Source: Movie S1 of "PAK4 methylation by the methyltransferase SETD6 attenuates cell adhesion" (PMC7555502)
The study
The authors ask whether methylation of the kinase PAK4 at lysine 473 by SETD6 affects adhesion, migration and invasion of human MDA-MB-231 breast cancer cells. They compare cells stably expressing empty plasmid, Flag PAK4 wild-type, or Flag PAK4 K473R, which SETD6 cannot methylate at that site.

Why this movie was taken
It belongs to the single-cell migration assay. Sparse cells were serum starved overnight, then given complete medium with Hoechst (a DNA stain), and imaged every 5 min for 4 h on an automated microscope (20x). The movie is a single grey brightfield panel; no Hoechst colour is visible in the frames supplied. The thin coloured line is a TrackMate (Fiji) migration track, already drawn in full in the first frame; its blue-to-red colour key is not explained. No label, clock or scale bar is visible. The condition is not stated; the order suggests empty plasmid, but this is unsure.

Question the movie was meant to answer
How does a single cell of this line move, and what shape does it have, over the recording?

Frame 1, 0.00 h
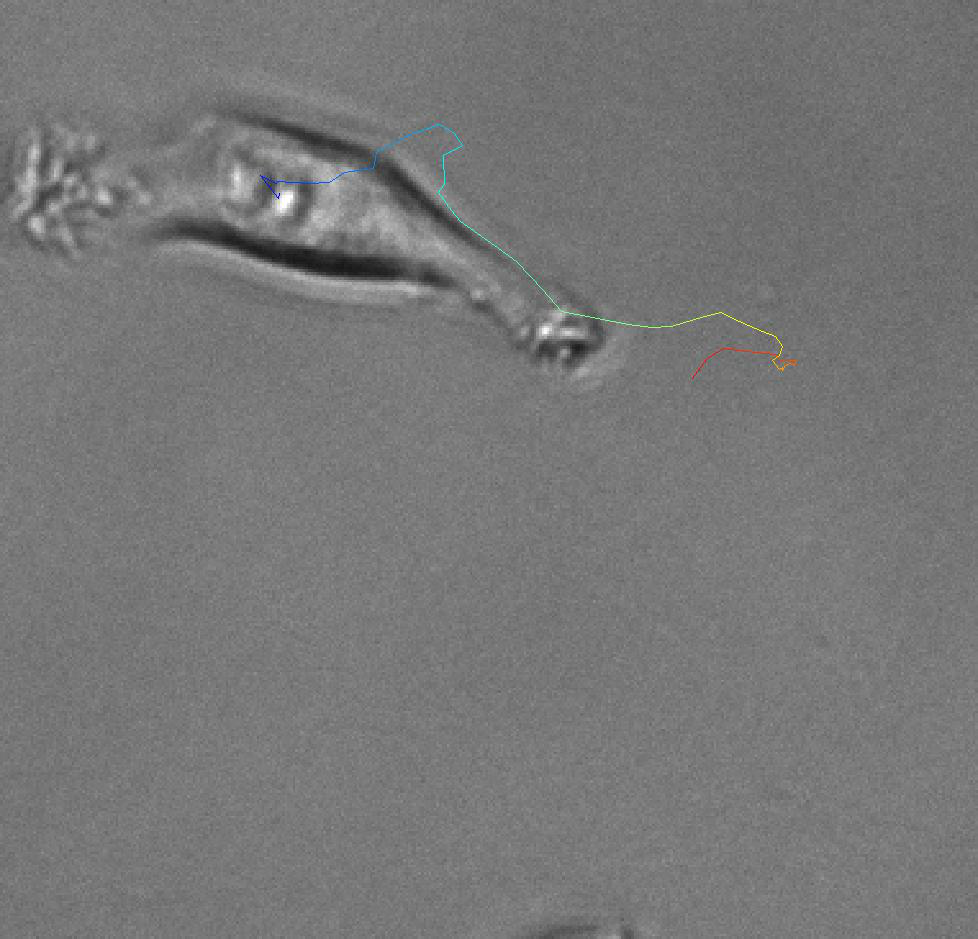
This MDA-MB-231 cell is a mesenchymal-type, invasive breast cancer cell that crawls alone. In such cells, actin polymerisation pushes the membrane forward, integrin adhesions grip the substrate, and actomyosin contraction brings up the nucleus and releases the rear. PAK4, a kinase acting downstream of Cdc42, helps control actin and adhesion turnover. The assay asks whether SETD6 methylation of PAK4 at K473 alters this cycle; serum returned after starvation supplies the stimulus to move. Which PAK4 construct this cell carries, if any, is not shown.

The cell is already attached, spread and elongated, with two competing ends. Its thick body holds what is probably the nucleus, with bright, nucleolus-like spots. At one end it thins into a flat region with a crinkled, granular margin, probably ruffles or small blebs. At the other it tapers into a narrow process with a knobbed, refractile tip, which could be a small ruffling protrusion or an adherent tail. A still frame cannot say which end leads. One end of the pre-drawn track lies over the nucleus, probably its start, and the path runs past the narrow process, so that process may prove to be the front. With almost no neighbours nearby, contact guidance by other cells is unlikely.

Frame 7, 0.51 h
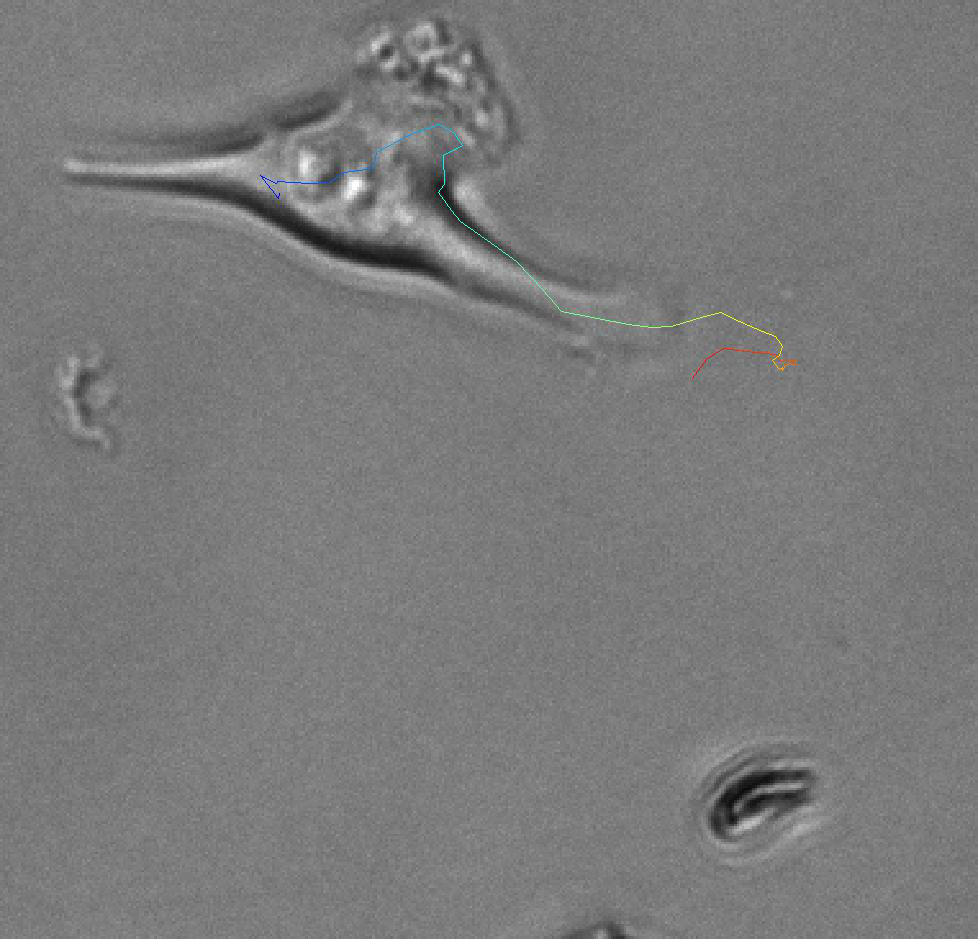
The cell repolarises over this half hour: the flat, crinkled end loses the contest and becomes the tail. Its ruffling margin shrinks to a small knob, its neck thins, and by 0.51 h only a smooth, tapered process remains. Probably protrusion fails there first and RhoA-driven actomyosin contraction then draws the rear in, while residual adhesions keep it stretched.

Meanwhile the narrow process advances, and its knobbed tip flattens into a thin, faint lamella, as expected if it is gaining grip on the substrate. This supports the earlier guess that it is a front. A second protrusion erupts from the cell's flank around 0.26 h and grows into a broad, ruffled or blebby lobe, probably from a fresh patch of Rac/Cdc42-driven actin assembly, perhaps with pressure-driven blebs. The nucleus, marked by its paired bright spots, barely moves at first, then shifts toward both new protrusions as the tail narrows. The cell now has two rival fronts and one rear, so its direction is not settled.

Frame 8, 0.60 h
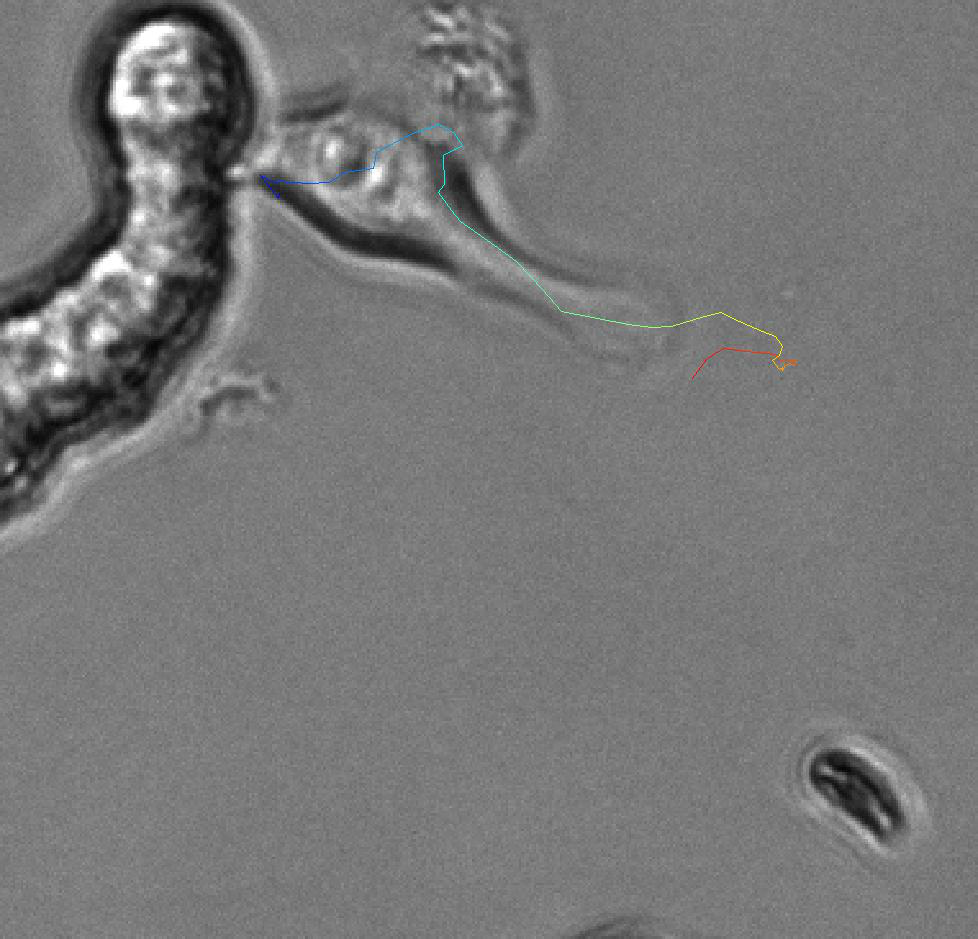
The cell keeps both fronts running while its body is drawn toward them. The nucleus, followed by its paired bright spots, advances a short way from the tail, probably pulled by forward adhesions and pushed by rear contraction. The flank lobe reaches farther outward, and its coarse, bleb-like surface becomes a finer, ridged sheet joined to the body by a thin, flat zone. This suggests that actin-driven ruffling is replacing any blebbing, though a change in focus could contribute. The other front's lamella spreads only slightly, so neither has won.

The thick, granular body now lying across the tail is probably a floating clump of cells or debris. It arrived within about 5 min, much too fast for crawling, and smaller loose bodies also shifted and turned. It hides the tail's outer part, so tail retraction cannot be judged. Contact could perturb the rear, but the nuclear shift was already under way.

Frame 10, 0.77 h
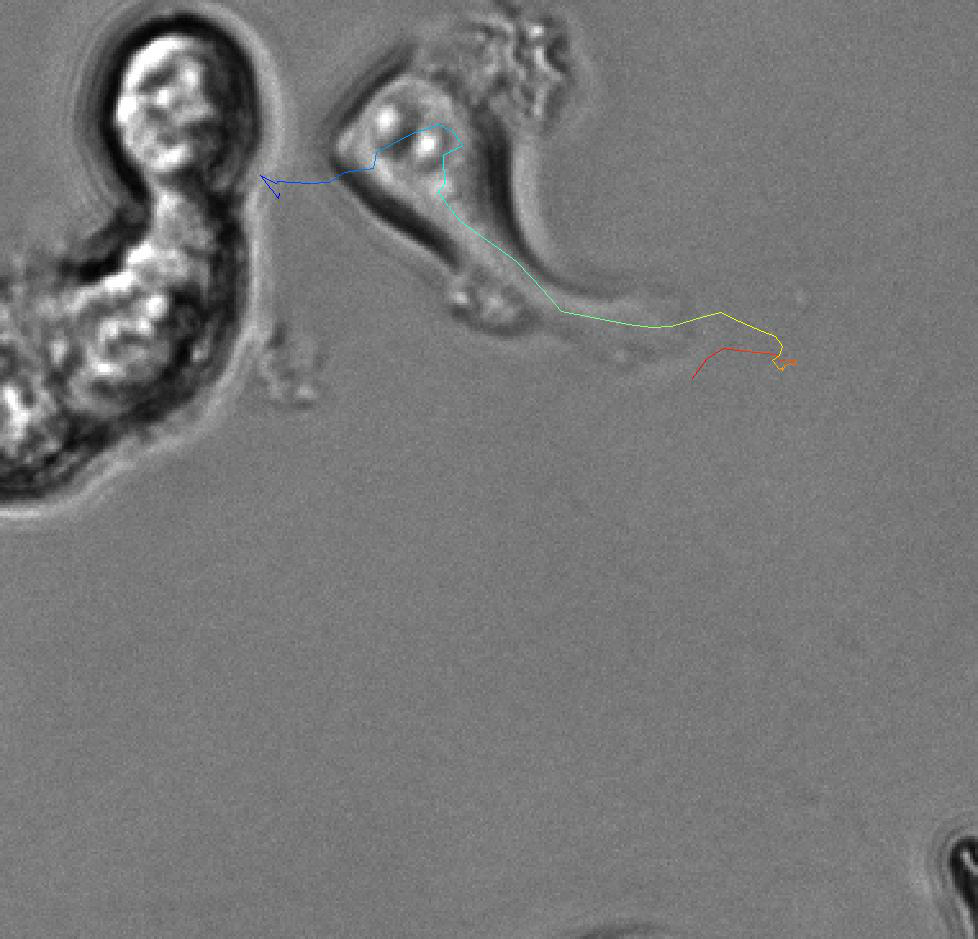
The cell pulls in its thin tail, and its body catches up with its fronts. The rear was still a narrow point reaching the granular clump at 0.60 h. By 0.68 h it is already a blunt corner just clear of the clump, and by 0.77 h it has moved about as far again. The thin tail was therefore lost early, probably as its adhesions gave way under actomyosin tension, although the clump hid its outer part. The nucleus advances with the rear, faster after 0.68 h, veering toward the flank lobe, so that front probably exerts the stronger pull for now.

The lobe keeps reworking its coarse folds, which favours continued ruffling but weakens the earlier idea of a steady change to a finer sheet. The long process stays extended with little net gain. A new small ruffle appears beside its base by 0.77 h, showing that protrusion is still not confined to one front.

The clump stays nearby as its end rounds above a narrowing waist, which loosely attached living cells could do, so "floating debris" is now less certain. The fringe beside it is a separate loose body that was already adrift at 0.51 h, so its changes say nothing about the clump.

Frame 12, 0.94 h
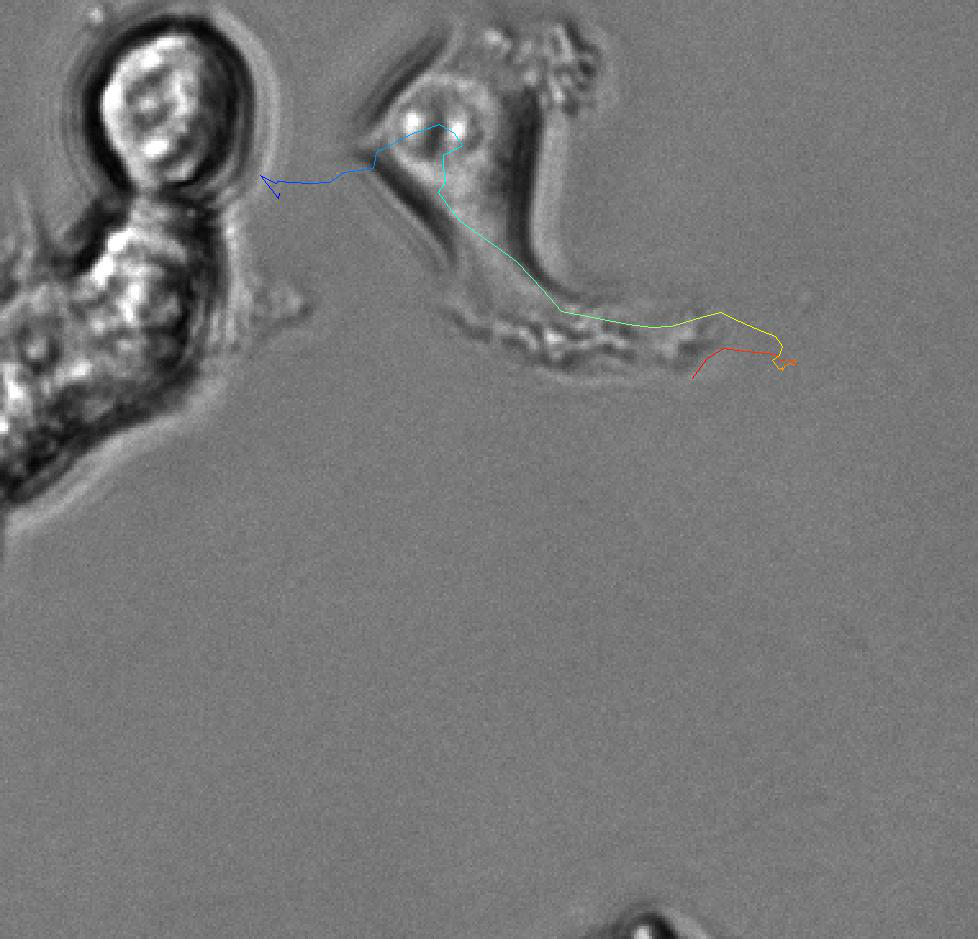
The cell turns its long process into a broad leading edge, tipping the contest toward that front. The small ruffle at its base breaks up and spreads by 0.85 h. By 0.94 h a wavy, ridged margin runs along most of that side of the process, fringing a wider, flat sheet. Probably Rac-driven branched actin assembly spread along the edge; new adhesions may be stabilising it.

The flank lobe still ruffles and shifts outward, but looks smaller. The edge between the fronts straightens into a taut arc, suggesting tension between their adhesions.

The nucleus advances steadily while its paired spots swing toward level, consistent with some rotation. It now heads between the fronts, weakening the earlier view that the lobe pulls harder. The rear corner follows, faster after 0.85 h, and sharpens to a point, so retraction continues; some residual attachment probably still holds it.

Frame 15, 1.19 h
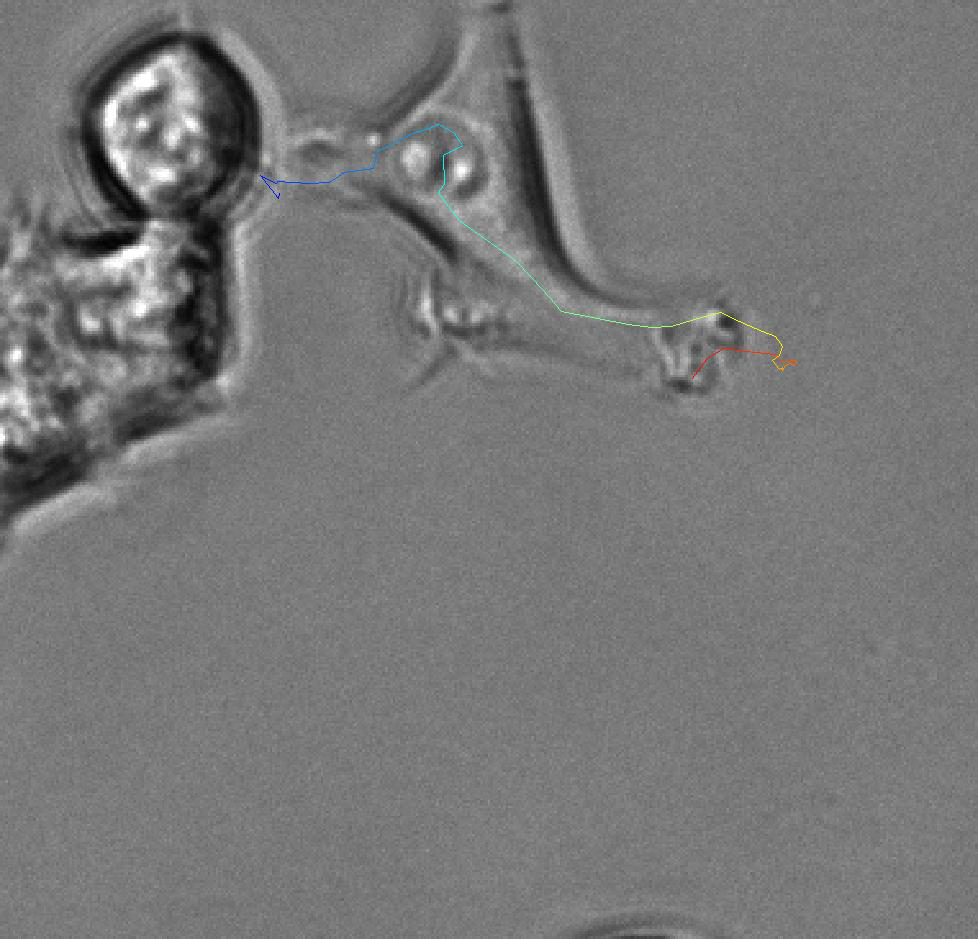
The cell resolves its contest between fronts in favour of the long process. The flank lobe loses its ruffles by 1.11 h, and by 1.19 h a smooth, tapering arm runs out of view in its place. This suggests that protrusion stopped there while adhesions held the arm under tension, as in a new tail, although its hidden tip could still be active.

The nucleus shifts toward the long process, where continuous ruffling breaks into two separate patches by 1.11 h, one at the base and one at the tip, with smooth membrane between. Probably Rac-driven actin assembly has become concentrated at the ends, so steering is still unsettled.

The old rear corner sprouts a thin spike by 1.11 h and a faint, flat lamella by 1.19 h, reaching toward the clump. Retraction there has given way to renewed protrusion; contact is unclear. The small loose body that had drifted beside the clump is gone by 1.02 h. The clump itself keeps a rounded end above a narrow waist and reshapes its margin, which leaves open whether it contains living cells.

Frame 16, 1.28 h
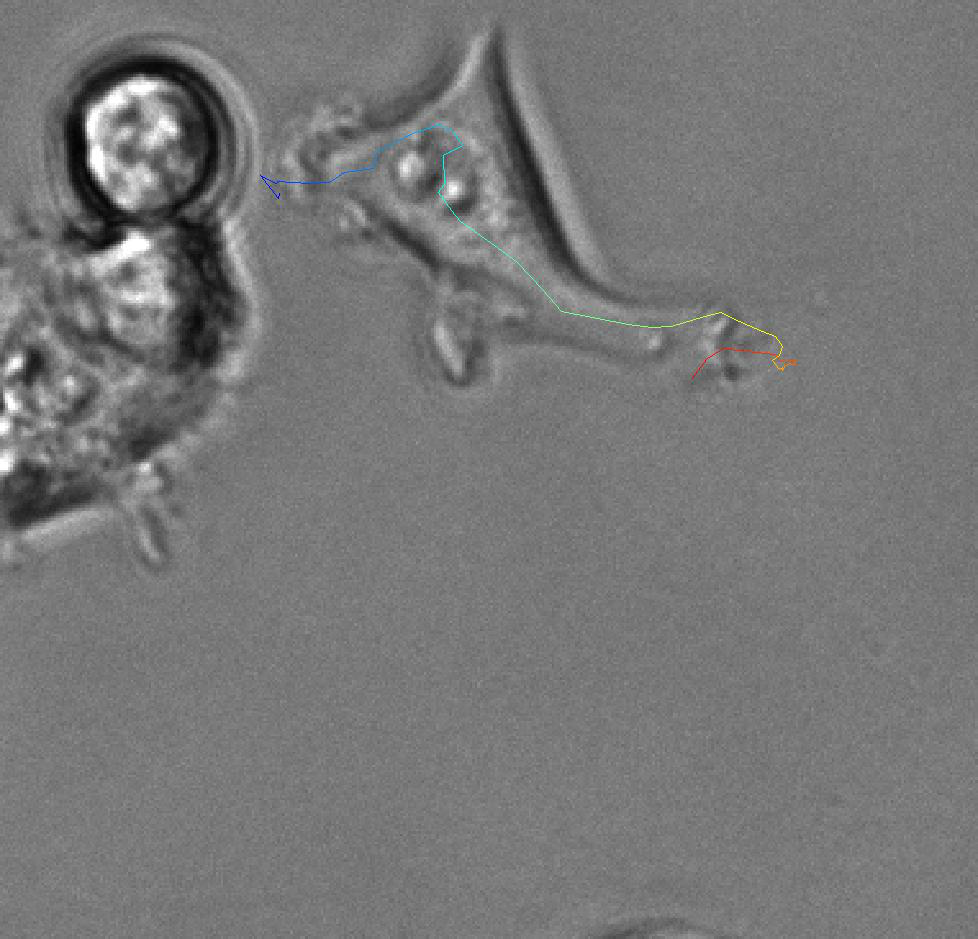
The cell now treats the abandoned flank arm as a tail. The arm's tip, out of view at 1.19 h, has drawn back into sight as a smooth point without ruffles, so a hidden active tip now looks unlikely. Actomyosin tension probably pulls it in as its adhesions weaken. The nucleus shifts slightly away from it, as this would predict.

Protrusion continues at the other ends. The long process flattens its compact tip ruffle into a fainter, wider lamella, probably by spreading onto the substrate. The spiky ruffle at its base becomes a single thick, finger-like lobe. The old rear now ruffles on both sides, so its flat lamella was an active second front, and the contest is less resolved than I wrote at 1.19 h. A gap separates it from the clump, so contact is not evident.

The clump's rounded end is more sharply constricted from the rest. A new finger-like protrusion extends from its lower edge, the first clear sign that it contains living cells.

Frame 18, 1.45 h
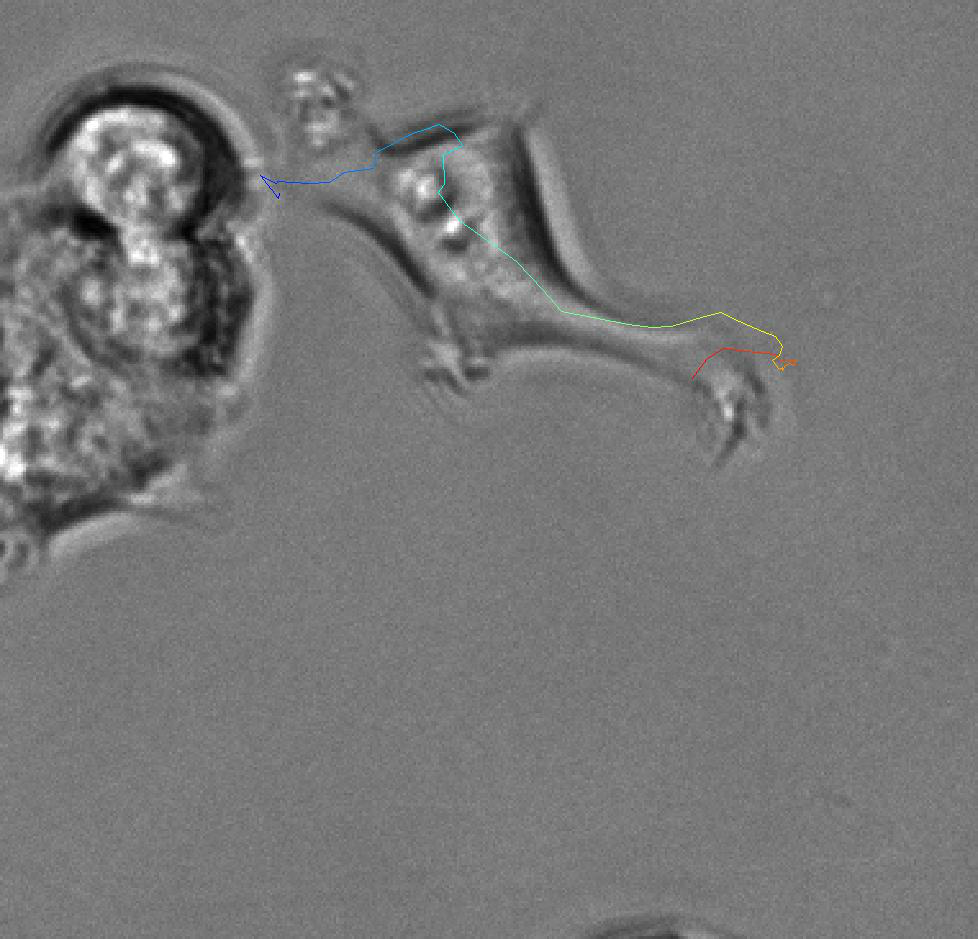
The cell pulls in its abandoned flank arm while the two opposite ends keep competing. The arm's tip shortens most before 1.36 h, then slows and ends as a blunt corner by 1.45 h, as expected if a weak adhesion gave way and actomyosin drew the membrane back. The nucleus drifts slightly away from it, toward the long process.

The long process rebuilds its tip: the faint lamella becomes a fan-shaped ruffle turned sideways, suggesting that actin assembly is shifting to a new part of the edge. The finger-like lobe at its base shrinks to a knob, then re-forms as spiky ruffles, so it probably never adhered firmly. The membrane between them is now smooth and arched, probably under tension.

The old rear also persists as a front. Its ruffles on one side collapse, while those on the other gather into a rounded lobe. A flat sheet extends toward the clump, narrowing the gap until contact is possible, though unproven.

The clump spreads a fan of fingers by 1.36 h and withdraws most by 1.45 h, making living cells very likely.

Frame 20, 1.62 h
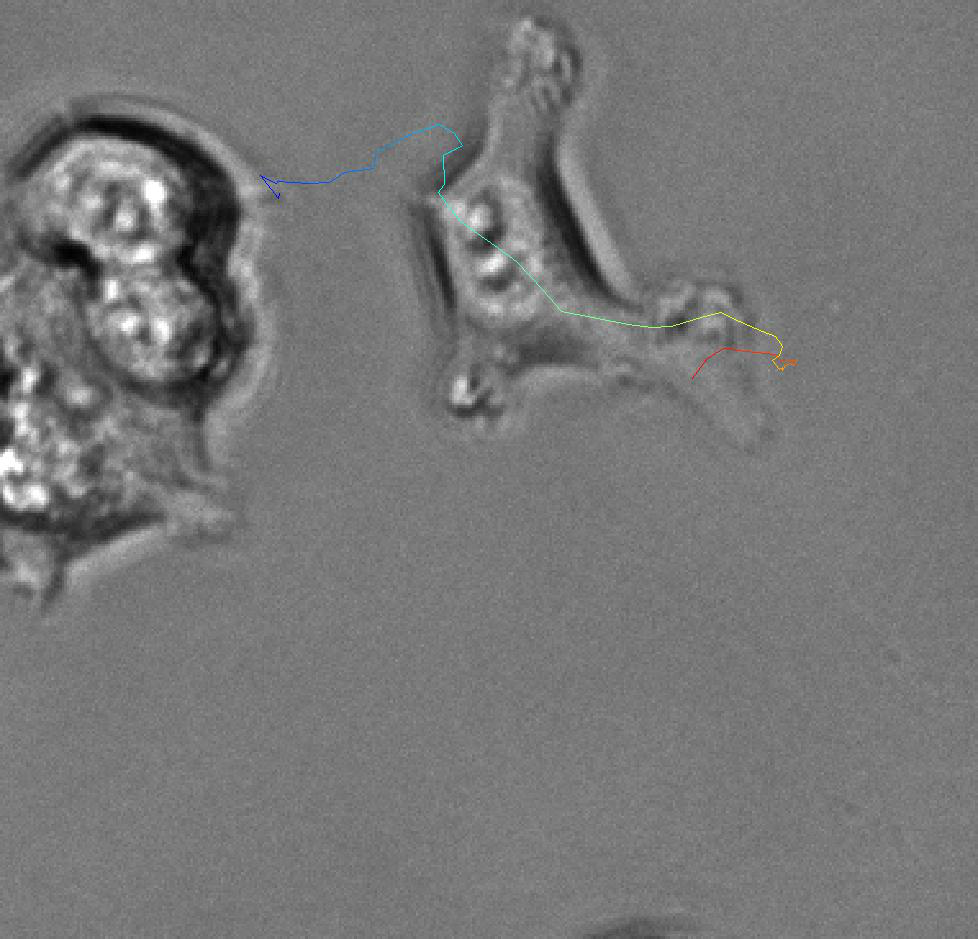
The cell swaps polarity again: it gives up the old rear front beside the clump and revives the flank arm. The rear lobe loses its ruffles by 1.53 h, leaving a thin, tapering process. That process then snaps back within about 5 min to a short corner with a taut edge, probably because adhesions gave way under actomyosin tension. In the same 5 min the nucleus jumps toward the long process, more than four times as far as in the 5 min before, as expected if the released end had been holding it back. Retreat after possible contact would fit contact inhibition of locomotion, but contact was never proven and the same front-switching happened earlier.

The flank corner erupts into spiky ruffles by 1.53 h and becomes a thick arm with a ruffled end by 1.62 h, so it is no longer a tail. The long process swaps its tip ruffle for a thin, wide fan, with ruffling now on its opposite side, suggesting that actin assembly has moved along the edge. The basal ruffle compacts to a knob, probably poorly attached.

In the clump, the second rounded body, already visible below the waist at 1.36 h, becomes sharper while the waist widens, so cytokinesis is not evident.

